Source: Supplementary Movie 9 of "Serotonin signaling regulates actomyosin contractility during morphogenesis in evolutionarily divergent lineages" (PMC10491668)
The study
The authors use genetics and live imaging in Drosophila embryos, plus drug treatment of chick embryos, to ask whether serotonin and its receptors have a role in tissue shape changes during early development. 5HT2A is a serotonin receptor; Cirl (Latrophilin) is an adhesion receptor. Both are G protein-coupled receptors.

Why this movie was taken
It is part of a test of genetic interaction between Cirl and 5HT2A. It shows the ectoderm of living embryos during germ-band extension. Four panels, top to bottom: control; 5HT2A-/- (null mutant); Cirl-/- (null mutant); Cirl-/- 5HT2A-/+ (Cirl null with one mutant copy of 5HT2A). The single grey channel is sqh::mCherry, the tagged regulatory light chain of Myosin II; brighter means more Myosin II. Each frame is a maximum projection of the 10 most apical planes, 0.5 µm apart, taken with a 100X objective every 15 s. The printed clock runs from 00:00 to 20:00 (min:sec). Scale bar 10 µm. Body axes are not labelled.

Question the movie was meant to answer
How do the level and distribution of Myosin II, and the behaviour of the cells, compare over time between the four genotypes?

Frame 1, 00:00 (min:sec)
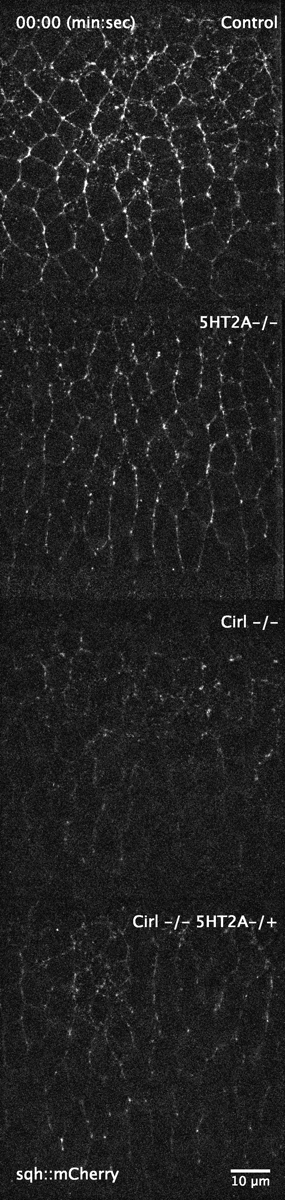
This is the Drosophila ectoderm, an epithelial sheet that narrows dorsoventrally and lengthens along the head-tail axis as its cells exchange neighbours. In earlier work, Rho1 and Rok, acting downstream of GPCRs, activate Myosin II in two pools: a pulsing medial-apical web, and a junctional pool enriched on interfaces between anterior and posterior neighbours. Toll receptors help set that polarity. Contraction shrinks those junctions, and new ones grow along the head-tail axis. The movie tests whether 5HT2A and Cirl feed the same contractile machinery; a phenotype worsened by losing one 5HT2A copy would suggest that they do.

Control cells already have strong, polarised Myosin II, with beaded cables on the vertical junctions, faint transverse ones and scattered medial foci. The head-tail axis is therefore probably horizontal. Some control cells carry Myosin II around most of their outline. The 5HT2A null keeps the polarity but at a lower level. The Cirl null has only sparse foci and faint junctions, and the Cirl null with one mutant 5HT2A copy is also weak, with some vertical junctions and a patch of foci. Many 5HT2A-null cells look dorsoventrally elongated, perhaps still stretched by mesoderm invagination. With one embryo per genotype, differences in stage or depth could contribute, so the time course matters.

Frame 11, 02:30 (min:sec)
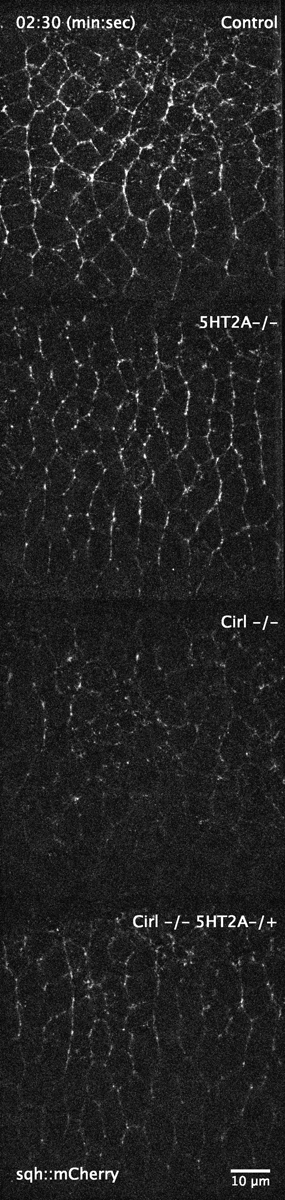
Control cells are shrinking junctions under polarised Myosin II tension while their sheet flows. On one interface between anterior and posterior neighbours, about 3 µm long at 00:45, Myosin II concentrates into a short, dense rod, which by 02:30 has collapsed to a bright point where several junctions converge. This is probably the first half of a neighbour exchange, as no new junction has grown from it yet. Medial foci appear and vanish while the cables persist, consistent with a pulsing web beside a more stable junctional pool. The control sheet moves about 10 µm along the presumed head-tail axis, whereas the three mutant sheets move 5-10 µm dorsoventrally. In earlier work the ectoderm is drawn to the ventral midline while the mesoderm invaginates (PMC11081494), so these mutants may be at an earlier phase than this control, unless the fields differ.

The 5HT2A null is accumulating Myosin II on its vertical junctions, where beads are joining into more continuous cables, so polarised recruitment proceeds without this receptor. The Cirl null stays sparse, with short-lived foci and a few vertical junctions filling in. Cirl-null cells with one mutant 5HT2A copy gain modest junctional Myosin II and keep a fluctuating medial patch, so this embryo does not yet look worse than the Cirl null alone.

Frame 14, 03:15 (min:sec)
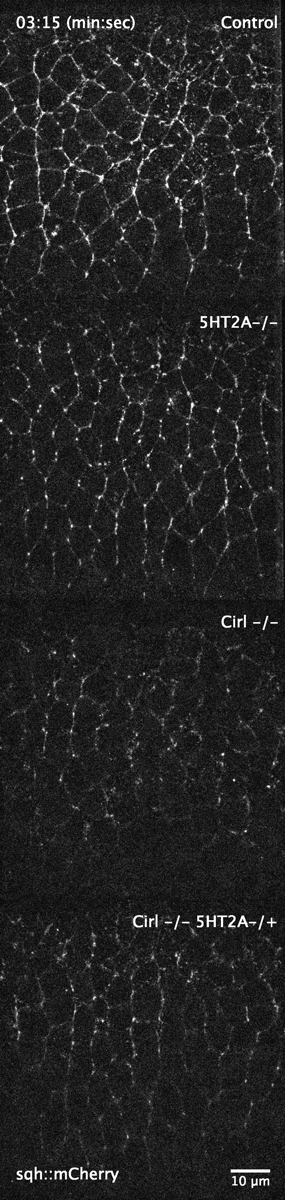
Control cells are running asynchronous medial pulses beside a persistent junctional network. One cell gathers scattered apical Myosin II into a compact focus by 03:15, while another cell's focus, prominent at 03:00, has largely dispersed 15 s later. Such rapid assembly and loss fits actomyosin pulsing, probably from local Rho1 activation followed by inhibition and disassembly. The bright point where several junctions converge persists without clearly resolving, so a neighbour exchange is still unproven there; a new junction along the head-tail axis would be the test.

5HT2A-null cells keep vertical enrichment, but their cables remain beaded and the earlier gain has not clearly continued. Their outlines look more zigzag and polygonal, perhaps as dorsoventral stretch relaxes. Cirl-null cells show a few more vertical segments and partial outlines, but Myosin II stays weak. Cirl-null cells with one mutant 5HT2A copy retain dim, beaded vertical junctions and changing foci: polarity is evident despite low Myosin II, and no stronger defect is yet apparent.

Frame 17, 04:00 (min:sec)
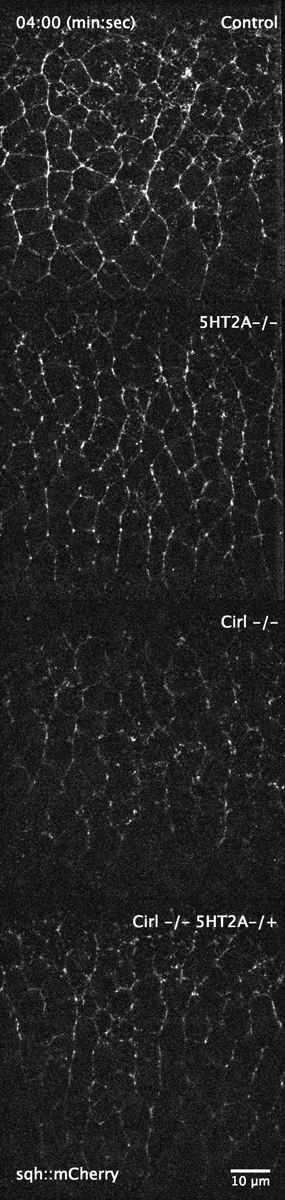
Control cells are redistributing Myosin II while a possible neighbour exchange remains stalled. At least four junctions, probably five, meet at the long-lived dense point, but no new junction separates them. Nearby, apical Myosin II clusters beside a fragmented vertical interface at 03:45; by 04:00 the cluster has largely gone and the cable looks more continuous. In other work medial pulses flow into junctions and, about half the time, into vertices (PMC6037471), which may be happening here, although local dispersal and new recruitment would look similar. Control cells also drift together by about 2-4 µm along the presumed head-tail axis. The mutant sheets move just as far, but mainly dorsoventrally: about 1.5-3 µm in the single nulls and 3 µm in the Cirl null with one mutant 5HT2A copy. The sheets therefore differ in the direction of flow more than in its speed, and stage or field position could explain that.

5HT2A-null cells keep beaded, polarised vertical cables. One Cirl-null cell transiently strengthens part of its outline, then loses it, so assembly still occurs but is weak and poorly sustained. Cirl-null cells with one mutant 5HT2A copy keep their active patch and faint vertical polarity, still without a stronger defect than the Cirl null.

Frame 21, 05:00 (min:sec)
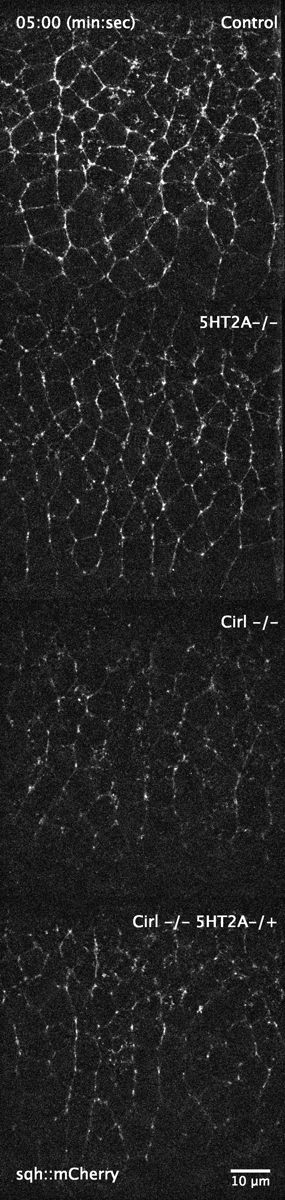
Control cells are assembling and dismantling contractile Myosin II clusters within about 30-60 s. One scattered cluster beside a junction swells by 04:30, compacts by 04:45 and is nearly gone by 05:00, leaving only a dim interface. A neighbouring cluster instead condenses into a bright line along its junction, as if medial Myosin II merged with the cortex, though recruitment in place remains possible. The stalled meeting point is now a short oblique rod, with no clear new junction. The control sheet drifts about 3 µm, only slightly farther on one side than the other.

5HT2A-null cells keep beaded, polarised cables and show more of their transverse outlines. Cirl-null cells produce a brief burst of apical foci around 04:15-04:30 that fades without lasting junctional enrichment. In both single nulls one side of the sheet moves about 2 µm farther along the head-tail axis than the other, so both are lengthening locally despite less Myosin II. Cirl-null cells with one mutant 5HT2A copy slide 4-5 µm dorsoventrally with little lengthening and hold long vertical cables throughout, so polarised Myosin II can persist here, and its level looks no worse than in the Cirl null.

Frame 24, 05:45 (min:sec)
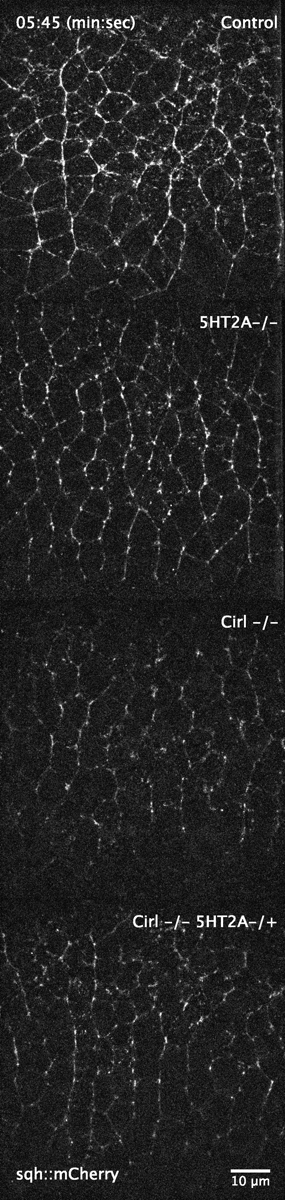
Control cells are reinforcing selected junctions as medial Myosin II pulses end beside them. In one small cell, scattered apical Myosin II gathers by 05:15, compacts against a junction by 05:30 and then shrinks, while the adjoining oblique interface brightens into a taut-looking line. A neighbouring cluster condenses into a short, nearly transverse line, so pulses can end on interfaces outside the vertical set. Both fit medial Myosin II joining the cortex, though local recruitment is not excluded. Junctions still converge on dense points without clear new ones growing out, and the sheet drifts about another 2 µm.

5HT2A-null cells hold beaded vertical cables with little net change. Cirl-null cells briefly align more vertical segments by 05:30, then dim, so polarity survives but is poorly sustained. In Cirl-null cells with one mutant 5HT2A copy, the medial patch largely disperses and the strongest cable looks dimmer and more fragmented by 05:45; whether this lasts will decide if it is more than fluctuation.

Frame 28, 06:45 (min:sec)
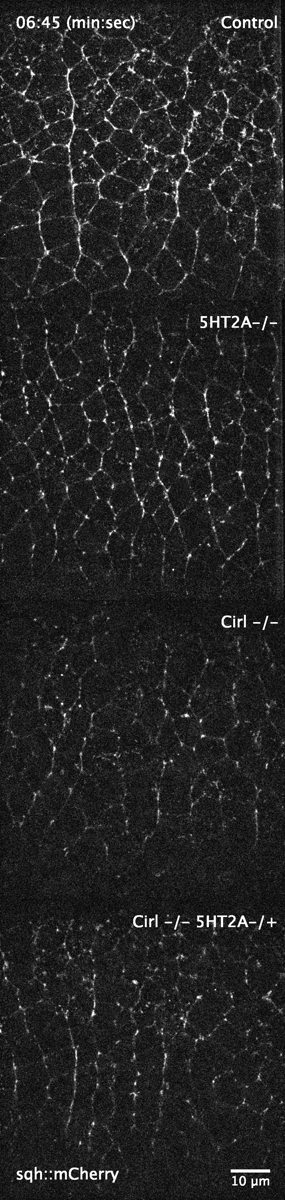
Control cells are beginning to open a new junction at the long-lived meeting point. Its Myosin II splits into two dots that lie side by side along the head-tail axis, about 1 µm apart at 06:00 and nearly 2 µm by 06:30, as expected if the cells above and below are coming into contact. Elsewhere, control cells link separate contractile junctions into a multicellular cable: a weak stretch of one vertical interface fills with Myosin II by 06:45, the sideways step below it straightens, and the line runs across several cells as if under shared tension. A focus on another interface gives way to a continuous line by 06:15, which fits redistribution along the junction, though fresh recruitment is possible.

5HT2A-null cells keep their vertical cables. Cirl-null cells hold at least two dim vertical segments throughout the interval, so their junctional Myosin II is more persistent than I suggested. In Cirl-null cells with one mutant 5HT2A copy, the main cable recovers, making its dimming a fluctuation.

The sheet moves about 2 µm along the head-tail axis in control and 1-3 µm in the single nulls. The last sheet hardly moves that way but slides 3-4 µm dorsoventrally, the fastest of the four, so its direction of flow differs rather than its ability to move.

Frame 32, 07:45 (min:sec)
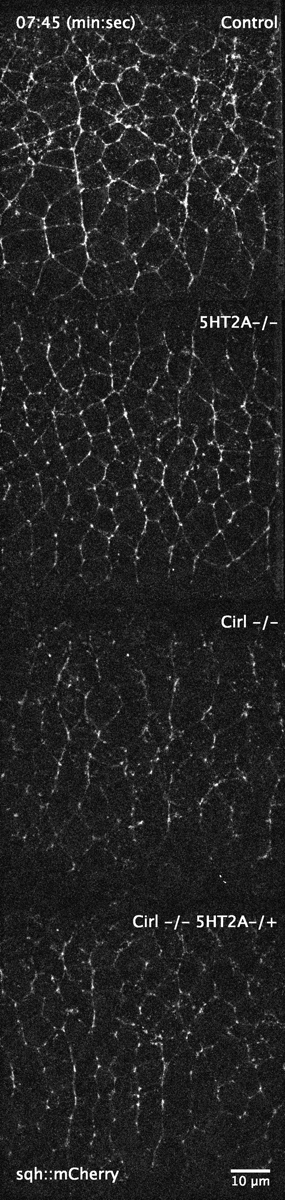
Control cells are extending a new junction along the head-tail axis. The two Myosin II dots at the former meeting point move from about 2 µm apart at 07:00 to 3.6 µm at 07:45, with a dim transverse edge between them. A vertical junction shrank to a point here by 02:30, so this is the growth half of a neighbour exchange, delayed by several minutes. Control cells also gather Myosin II at corners: one cell loads a corner and its adjoining edge by 07:00-07:15, and by 07:30 this has condensed into a dense vertex while the vertical interface below dims without clearly shortening. Nearby, a sideways step in a second vertical interface straightens, leaving a continuous line across several cells that probably share tension.

5HT2A-null cells keep beaded vertical cables, but with more Myosin II at vertices and on oblique or transverse edges. Cirl-null cells run a pulse: foci and a curved edge brighten by 07:15-07:30, then mostly fade, while vertical segments line up into a faint long cable. Weak Myosin II can still organise across cells without Cirl.

The Cirl-null sheet moves 1-3 µm along the head-tail axis and 2-4 µm dorsoventrally, more than control, so low Myosin II alone does not predict slow movement. Cirl-null cells with one mutant 5HT2A copy slide about 3 µm dorsoventrally, their cables dimming as medial foci reassemble.

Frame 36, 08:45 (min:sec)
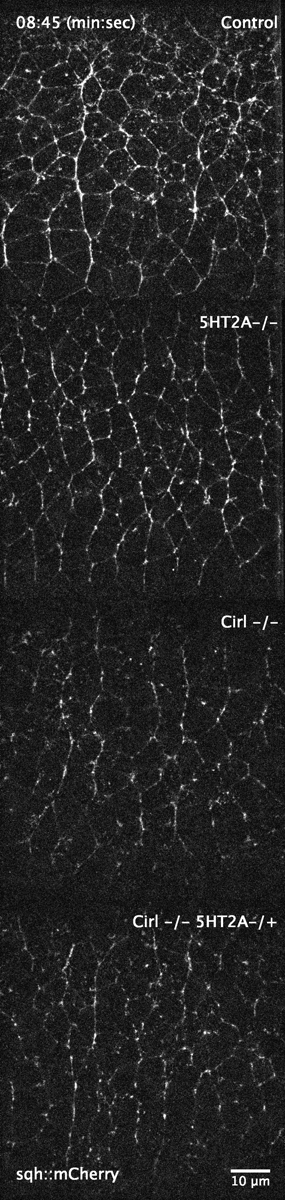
Control cells have now completed a neighbour exchange and are feeding pulses of apical Myosin II onto nearby junctions. The new transverse junction is about 4 µm long by 08:00-08:15, when a Myosin II cluster starts to gather on it. At one node on a vertical interface, Myosin II swells into a star-shaped cluster by 08:15-08:30, with arms reaching into the neighbouring cell; by 08:45 the arms have mostly withdrawn to a compact point, while the cable below dims. Probably actomyosin flows into that node, although disassembly of the arms would look similar. Separate medial foci in a larger cell peak at 08:30 and fade.

5HT2A-null cells brighten one vertical segment by 08:15 and hold it, so junctional recruitment remains active without this receptor. Cirl-null cells keep thin, beaded vertical lines with little net gain. In Cirl-null cells with one mutant 5HT2A copy, several vertical cables refill as the medial patch thins, so their earlier dimming was again fluctuation. This sheet slides about 4 µm dorsoventrally, more than any other, and its Myosin II polarity is no worse than in the Cirl null.

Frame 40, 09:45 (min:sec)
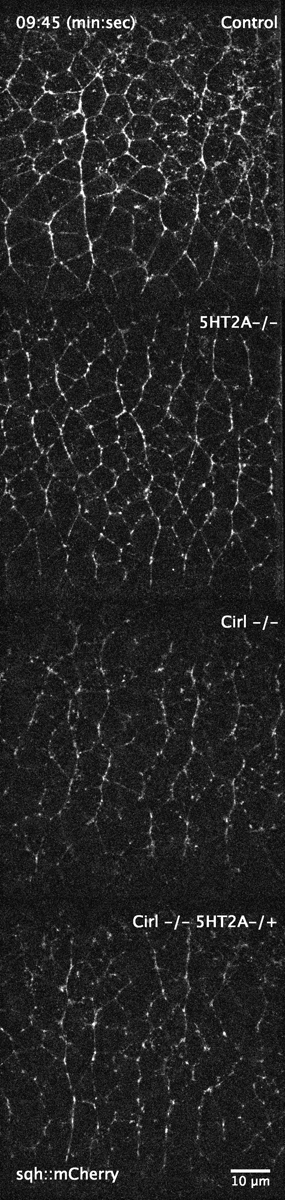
The 5HT2A-null cells are now the clearest site of junctional contraction. Beads on one vertical interface thicken by 09:15-09:30 and merge into a smoother, curved line by 09:45. Next to it, a short oblique edge fills with Myosin II and shortens from nearly 4 µm at 09:00 to about 2 µm at 09:45. Between the two lies a dim transverse edge about 2 µm long. Its end vertices sit where four junctions had met within about 1 µm around 07:00, so it is probably a young junction left by a neighbour exchange; the contraction before it was not clearly visible. The right side of this sheet moves about 1.4 µm farther than the left, which fits local lengthening.

Control cells disperse the dense node on their second cable and part of the main cable's upper end, while medial foci multiply among the smaller cells beside them. Cirl-null cells align thin vertical lines across several cells. Cirl-null cells with one mutant 5HT2A copy link separate vertical segments into a longer cable while their sheet slides about 4 µm dorsoventrally, so no added polarity defect appears.

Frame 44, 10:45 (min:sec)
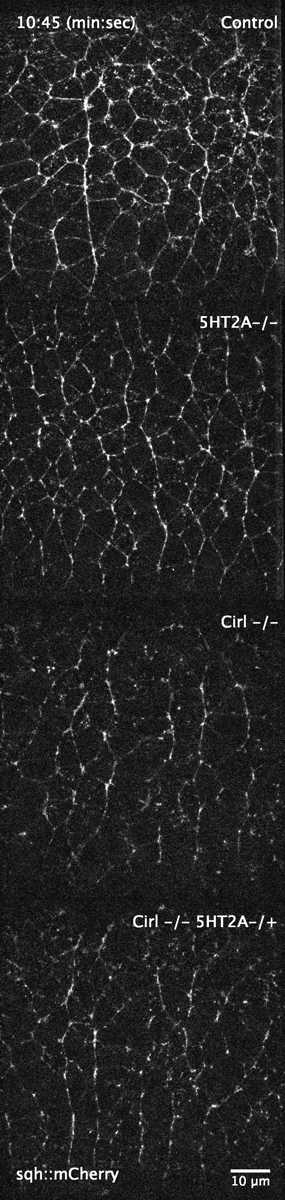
Control cells are trading medial Myosin II for junctional Myosin II. Among the smaller cells, the dense foci of 09:45 thin out by 10:30 as outlines sharpen. One weak, oblique interface fills from about 10:15 and by 10:45 joins its neighbours as a curved cable under two cells, while a vertical edge adjoining it dims. This fits medial Myosin II merging with the cortex, though recruitment in place is possible, and strong accumulation is clearly not confined to vertical junctions. The main cable remains continuous while a star-shaped cluster at its upper end peaks around 10:00-10:15 and disperses.

5HT2A-null cells are growing a new junction: the dim transverse edge between two vertical cables lengthens from about 2 µm at 10:00 to over 3 µm at 10:45, along the head-tail axis. The smooth line beside it becomes beaded again, so that recruitment was partly transient. Their sheet still moves farther on one side, consistent with local lengthening.

Cirl-null cells strengthen two long vertical cables, their clearest so far. With one 5HT2A copy also mutant, two cables strengthen as another fragments, and the sheet slides about 4 µm dorsoventrally; Myosin II shows no added polarity defect.

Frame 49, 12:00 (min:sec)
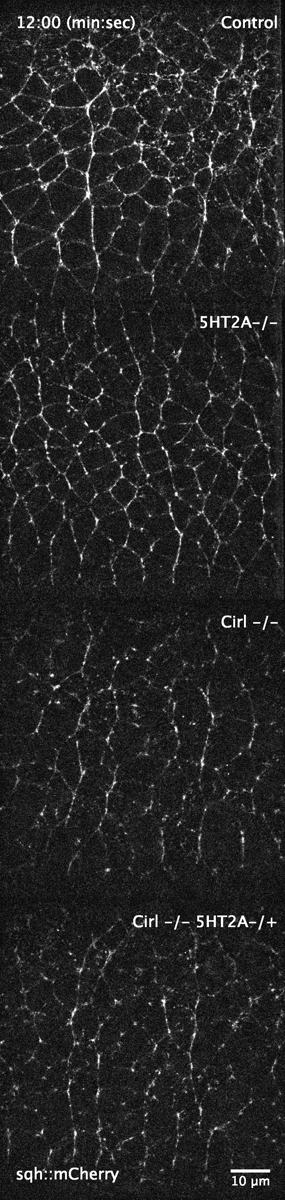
The 5HT2A-null cells are consolidating a new junction. The transverse edge between two vertical cables, over 3 µm long at 10:45, reaches about 3.5 µm and fills with Myosin II by 11:45, while the short oblique edge beside it shrinks from 2 to about 1 µm. Cells of this mutant can thus both contract junctions and grow new ones along the head-tail axis. Nearby, scattered apical Myosin II gathers beside a multicellular vertex from 11:30 and forms a star-like cluster by 12:00, consistent with a medial pulse drawn toward that corner. This sheet drifts about 2-4 µm, while the control's main cable hardly moves, so normal Myosin II levels do not guarantee faster drift.

Control cells dismantle the curved cable under two small cells between 11:15 and 11:45, so that recruitment was transient. Medial foci spread among neighbouring cells, while the main vertical cable stays strong.

Cirl-null cells keep thin vertical cables and briefly assemble a cluster of foci. With one 5HT2A copy also mutant, the sheet slides 5-6 µm dorsoventrally, bringing new cells into view, and cables dim by 12:00 without losing vertical polarity; this may be fluctuation or a difference between cells.

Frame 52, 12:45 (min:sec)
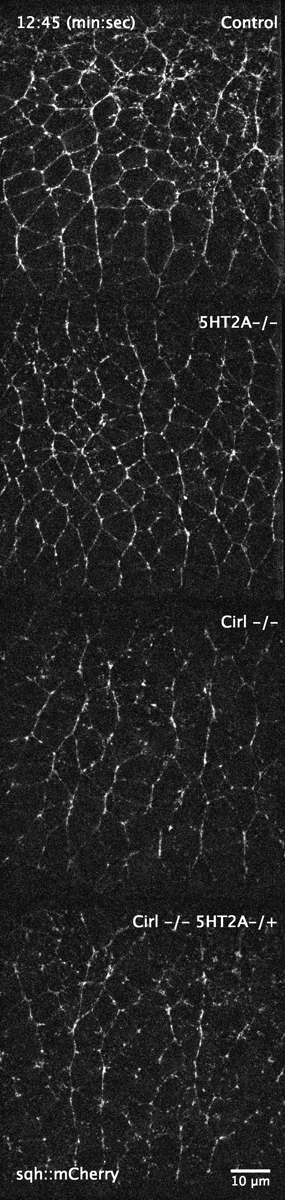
Control cells are again turning medial Myosin II into junctional Myosin II. A cluster lying beside the second vertical cable at 12:00 compacts against a nearby vertex by 12:15 and thins. Two oblique interfaces meeting there then fill, and by 12:45 they form nearly continuous lines. This fits medial Myosin II merging with the cortex, though recruitment in place remains possible. A small neighbouring cell starts its own cluster of foci by 12:45 as its outline dims. At the top of the main cable, another small cell gains Myosin II around most of its outline while the cable below thins, so recruitment there is not strictly polarised.

5HT2A-null cells keep their beaded cables and lengthen the new transverse junction to about 4 µm, while the oblique edge beside it closes to a single vertex. The star-like vertex elsewhere persists as a compact node without a new junction opening.

Cirl-null cells lose most of their cluster by 12:15 while an adjacent oblique interface becomes continuous, so the same sequence may operate at lower Myosin II. With one 5HT2A copy also mutant, cables fluctuate but persist; Myosin II is still biased to vertical junctions, though slightly less than in the Cirl null.

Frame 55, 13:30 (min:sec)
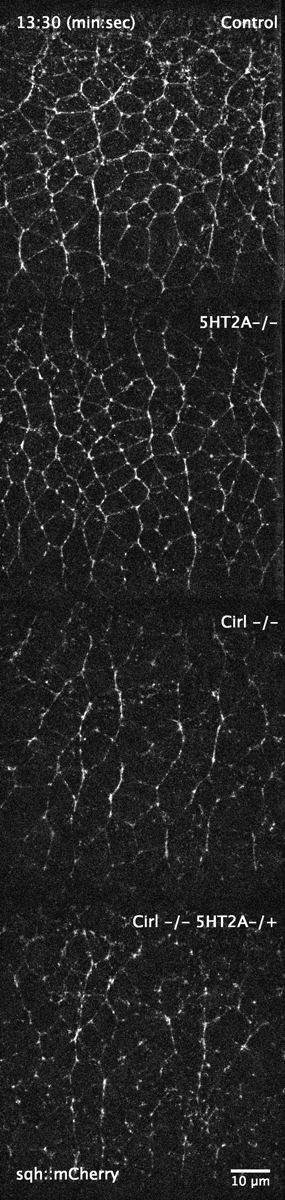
The 5HT2A-null cells are converting medial Myosin II into junctional Myosin II, a sequence I had seen mainly in control and Cirl-null cells. A cluster of apical foci lies beside a weak vertical interface at 13:00; by 13:15-13:30 the foci are nearly gone and the interface is an almost continuous line. This fits merging with the cortex, though recruitment in place is possible. Nearby, a dim gap fills and nearly links two vertical segments across several cells, while the star-like vertex shrinks without opening a new junction. Neither polarised recruitment nor this sequence therefore requires 5HT2A.

In control, the small cell at the top of the main cable loses its ring of Myosin II, leaving one strong oblique line, so its uniform enrichment was transient. Medial foci spread through neighbouring small cells.

Cirl-null cells thicken one vertical cable segment as their foci thin. With one 5HT2A copy also mutant, a cable fragments while foci gather around its lower end, and the sheet slides nearly 3 µm dorsoventrally.

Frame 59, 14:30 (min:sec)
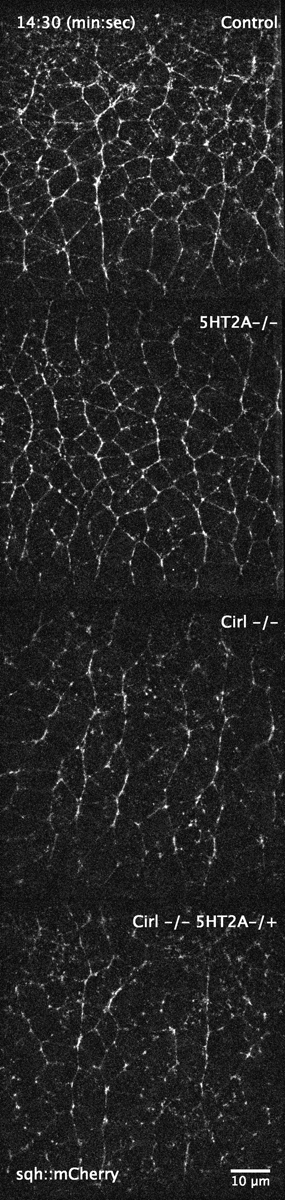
The 5HT2A-null cells are tightening short, vertical junctions. On one side of a small cell, a Myosin II-marked edge about 2 µm long draws in until its two ends nearly meet at one corner by 14:30, and another short edge nearby narrows too. This looks like the contraction half of a neighbour exchange, though no new junction follows there. Elsewhere in this sheet the new transverse junction has reached about 6 µm, and its Myosin II fades as it lengthens, so both halves of an exchange work without 5HT2A. Alongside, a gap in a vertical cable fills, and a dim oblique edge meeting it strengthens as the segment below becomes more beaded, so Myosin II is redistributed or turned over.

Control cells splay the strong oblique line at the main cable's upper end into a branched cluster by 14:30; the cable below stays strong. A dense vertex nearby peaks around 14:00-14:15, then fades.

Cirl-null cells join segments into longer, thin cables, while foci gather beside one. With one 5HT2A copy also mutant, the foci around the fragmented cable disperse as it becomes a thin, longer line, and a curved edge that forms by 13:45 persists. Assembly continues, but vertical bias across this field is now lower than in the Cirl null.

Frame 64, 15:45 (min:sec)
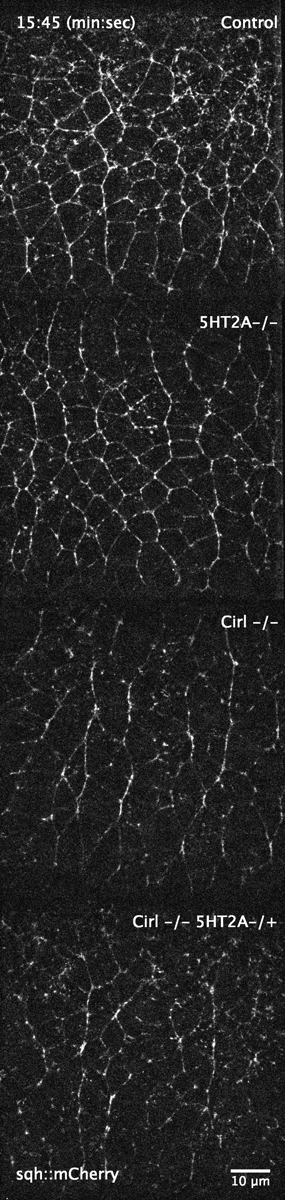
Control cells are shifting Myosin II from the main cable onto the interfaces that join it. A dense node partway along the cable briefly sends an arm into a neighbouring cell around 14:45, then disperses. By 15:30-15:45 two oblique edges on that side have filled, and the upper cable bends into a zigzag, so these edges may be pulling it sideways or tension along it may be falling. Below, the cable thins while a faint vertical interface beside it becomes continuous. A medial cluster peaks at 14:45-15:00 and is gone by 15:30, a typical pulse.

In the 5HT2A null, one cell builds a cluster of apical foci from about 15:00 that is still present at 15:45, so medial assembly does not need this receptor. The edge that closed to a point by 14:45 remains a dense four-way vertex.

Cirl-null cells lose foci but keep long, thin cables. With one 5HT2A copy also mutant, one cable becomes beaded as foci gather beside it, while the curved edge persists. Total Myosin II matches the Cirl null, but more of it lies on oblique and transverse edges; new cells have also entered this field, so genotype is not the only explanation.

